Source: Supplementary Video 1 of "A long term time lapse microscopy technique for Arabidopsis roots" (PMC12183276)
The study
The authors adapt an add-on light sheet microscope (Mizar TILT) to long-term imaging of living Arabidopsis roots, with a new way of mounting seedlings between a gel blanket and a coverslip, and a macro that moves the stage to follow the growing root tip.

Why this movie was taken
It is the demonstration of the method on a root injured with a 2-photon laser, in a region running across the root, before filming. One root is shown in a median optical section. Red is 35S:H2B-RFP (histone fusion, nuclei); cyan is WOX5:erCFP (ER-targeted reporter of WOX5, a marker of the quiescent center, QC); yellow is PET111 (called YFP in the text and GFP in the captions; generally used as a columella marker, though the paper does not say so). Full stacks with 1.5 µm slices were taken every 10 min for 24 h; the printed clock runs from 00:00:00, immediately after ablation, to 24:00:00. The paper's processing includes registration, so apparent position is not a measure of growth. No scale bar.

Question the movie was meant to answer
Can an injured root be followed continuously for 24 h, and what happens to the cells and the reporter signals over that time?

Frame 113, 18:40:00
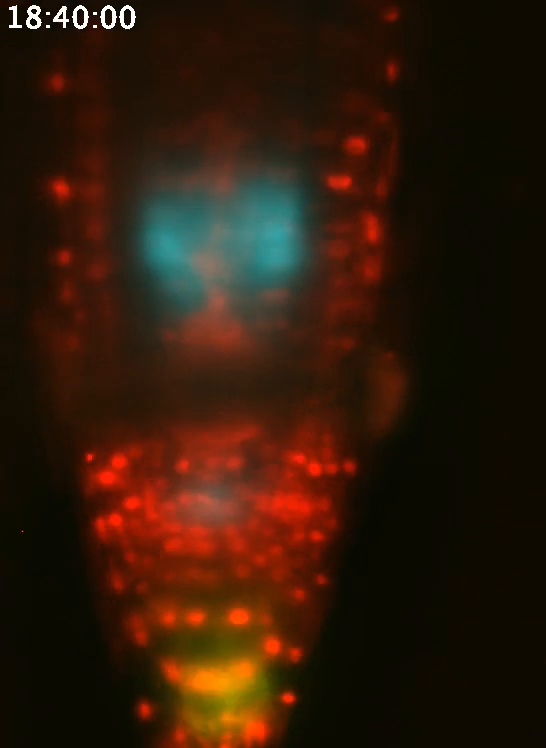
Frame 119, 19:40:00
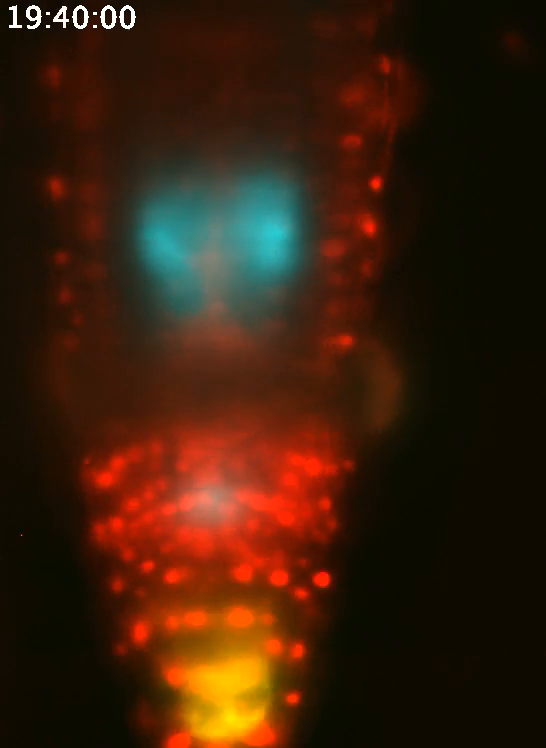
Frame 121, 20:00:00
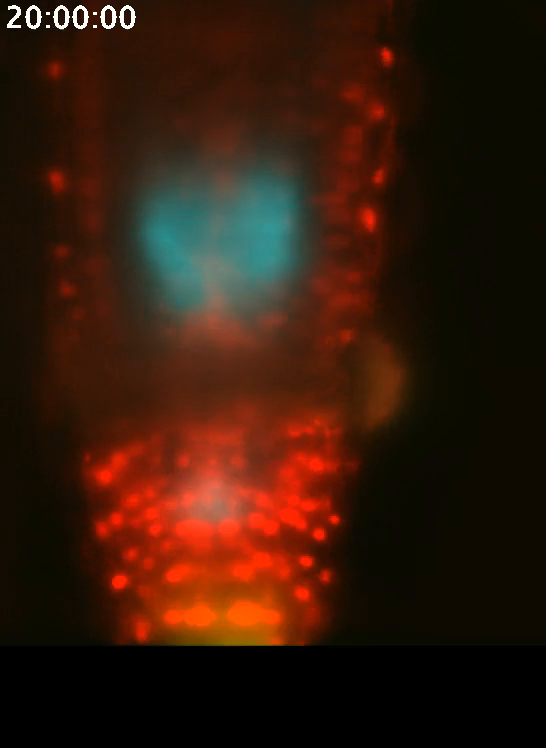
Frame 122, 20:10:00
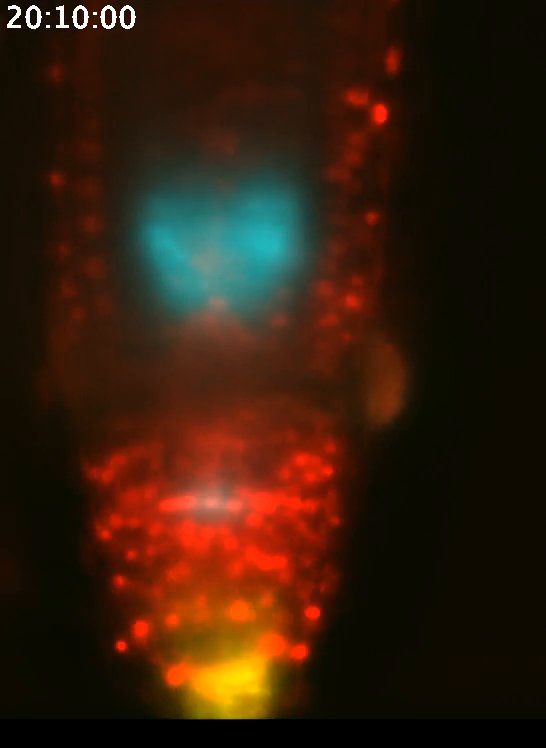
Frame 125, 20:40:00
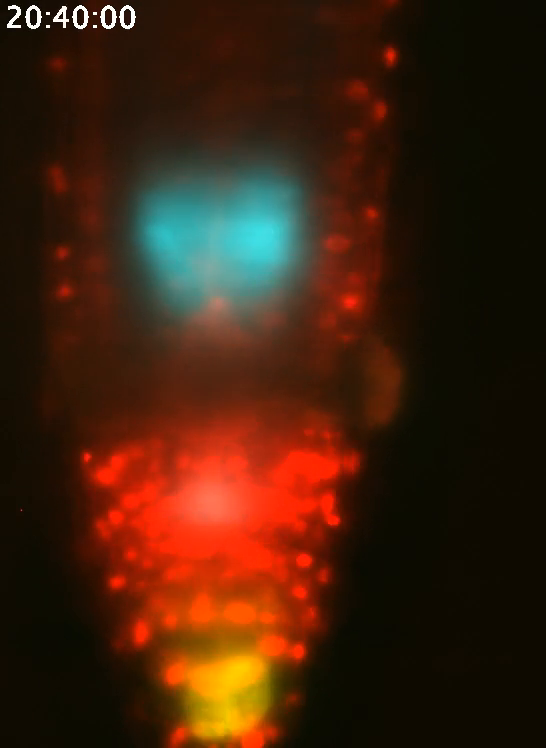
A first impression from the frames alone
The new WOX5 domain ends abruptly on its shootward side and tapers toward the cut. If auxin simply piles up at the cut, WOX5 might be expected to peak at the wound and decay shootward. The late domain looks the other way round. Its brightest shoulders lie farther from the wound, its shootward limit is rather flat and sharp (clear at 20:40 and 21:50), and it narrows and weakens toward the dome. Earlier, at 08:50 to 14:20, it was a softer haze. The stele may have restricted a broad response to a defined block of competent cells, while cells beside the wound are too damaged to respond. The sharp limit may mark a tissue or competence boundary. Signal loss through damaged tissue or a tilted section could produce part of the gradient.

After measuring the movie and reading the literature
Regenerating root: WOX5 peak lies off the wound
In one injured root, the new patch of the stem-cell-centre reporter WOX5 ends up brightest and widest on its side away from the wound and fades toward the wound, but its far edge is only modestly steeper than its near edge, much of the apparent sharpening coincides with a change of imaged section, and the paper already describes WOX5 settling into that shootward zone.

A root injured across its tip must rebuild a quiescent centre shootward of the wound, and WOX5 reports where. The first reader saw the late WOX5 domain as a block with an abrupt shootward limit that fades toward the cut, and proposed that a broad response had been restricted to competent cells. The deciding tests (3D per-cell profiles, cell tracking, auxin and viability reporters, more roots) cannot be run on this single-section movie of one root.

The fading is there. The cyan peak lay at least 82 pixels from the nuclear dome edge in 15 of 15 sampled frames, and this distance ends at 115-124 pixels. The domain becomes wider at its shootward end (ratio 0.96 to about 1.2). Cyan is not clipped.

The abrupt edge is overstated. Late, the shootward 20-80% flank is about 52 pixels against 64 tipward. It is the steeper side in 23 of 24 frames averaged across the domain, but in only 16, 16 and 22 of 24 in the left, middle and right strips. The old QC's flanks are 20-27 pixels, so a sharper edge could have been seen. Earlier the asymmetry was reversed: shootward steeper in 0 of 58 frames.

Much of the change from haze to block happens in one interval. Between 18:20 and 18:30 cyan jumps from 119 to 163, the shootward flank narrows and the peak row steps 23-30 pixels, just as the nuclear image changes (correlation 0.42, median 0.79) and ablation debris leaves the section. That suggests a different section or a rotated root. The peak was not drifting immediately before this, which counts against a smooth biological shift; the centroid and taper had changed partly beforehand. Figure 4B, with stronger cyan display, already shows a compact block around 11 h.

The restriction idea does not fit: the shootward half-maximum limit moves further shootward and the domain does not shrink. Damage beside the wound is untested: the peak was never at the wound edge, which allows it, but the early peak lay nearer the wound. General light loss is unlikely, since red rises where cyan falls.

The most economical explanation is in the paper: WOX5 is refined into the proximal of two domains, citing Efroni 2016 (not openable here), and distal divisions help delineate it (Supplementary Figure 1). That the taper here is this process is inference. The paper plots no axial profile that I found. The only other movie shows mounting.

Verdict: a real but modest gradient of a known kind in one root, with sharpness partly due to a section change. No shootward boundary is shown.

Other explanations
1) Section or tilt change makes most of the asymmetry reversal. For: steps in brightness, flank width and peak row all lie at frames 111-113, with the nuclear-image jump. Against: centroid drift and part of the taper precede it. About 0.25 as main cause; very likely contributes to the 'defined block' appearance.
2) Cells beside the wound are too damaged to respond (first reader). For: the peak was never at the dome edge, 15/15 sampled frames at least 82 px away. Against: before the jump the peak lay nearer the wound with the steeper flank on that side; late red near the dome is stronger, not weaker, though it may include debris. Untested without a viability dye. About 0.08.
3) A broad response restricted to a competent block at a tissue boundary. Against: the half-maximum shootward limit moves further shootward (median row 208 to 183), the tipward limit moves 318 to 304, and the domain does not shrink (about 110 to 121 px). No marker identifies a boundary. About 0.05.
4) Light loss through wound tissue. Against: red rises toward the dome while cyan falls, and the asymmetry was opposite early. Wavelength-specific loss is not excluded. About 0.02 as main cause.
Auxin piling up at the cut is untested: there is no auxin reporter.

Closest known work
Nearest opened: PMC12183276 (source), same root; states refinement to a proximal WOX5 domain and distal delineation; does not plot axial shape or the shootward limit. What is left as new is only the slope reversal and the modestly steeper shootward flank in one root. Efroni et al. 2016: not opened (two guessed PMC ids were not in the collection); known only through the source's statement. PMC10760015 (Lee et al., preprint), opened by keyword passages: similar two-photon ablation and light-sheet imaging; WIP4 and PET111 return shootward of the wound; no WOX5 axial profile in passages read. PMC12283381 (Kareem et al. 2025), opened by passages: measures distance from wound to high DR5 signal in cut petioles; different organ and reporter. PMC11706681, opened, keyword search only: no match for WOX5 or DR5. Sena 2009 (PMC2649681) not in the collection. Rahni 2024 did not surface in search.

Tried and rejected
Saturation of the new cyan domain as cause of a flat top: rejected, maxima 254 or less. Root tilt in the image plane: profiles were taken along a fitted axis; the asymmetry remains, but the fitted axis is noisy frame to frame. Tilt out of plane cannot be tested. Averaging across an oblique edge: three strips agree in direction late only for a majority of frames (16, 16, 22 of 24); in frames 122-133 the left strip's median difference is +1.3 px, that is no asymmetry. Pure frame shift at 111-112: a wider shift search did not restore correlation. Left lateral flank widths were unstable (about 32 to over 100 px) and were not used. The dome-edge measure failed at one frame, so late distances end at frame 135.

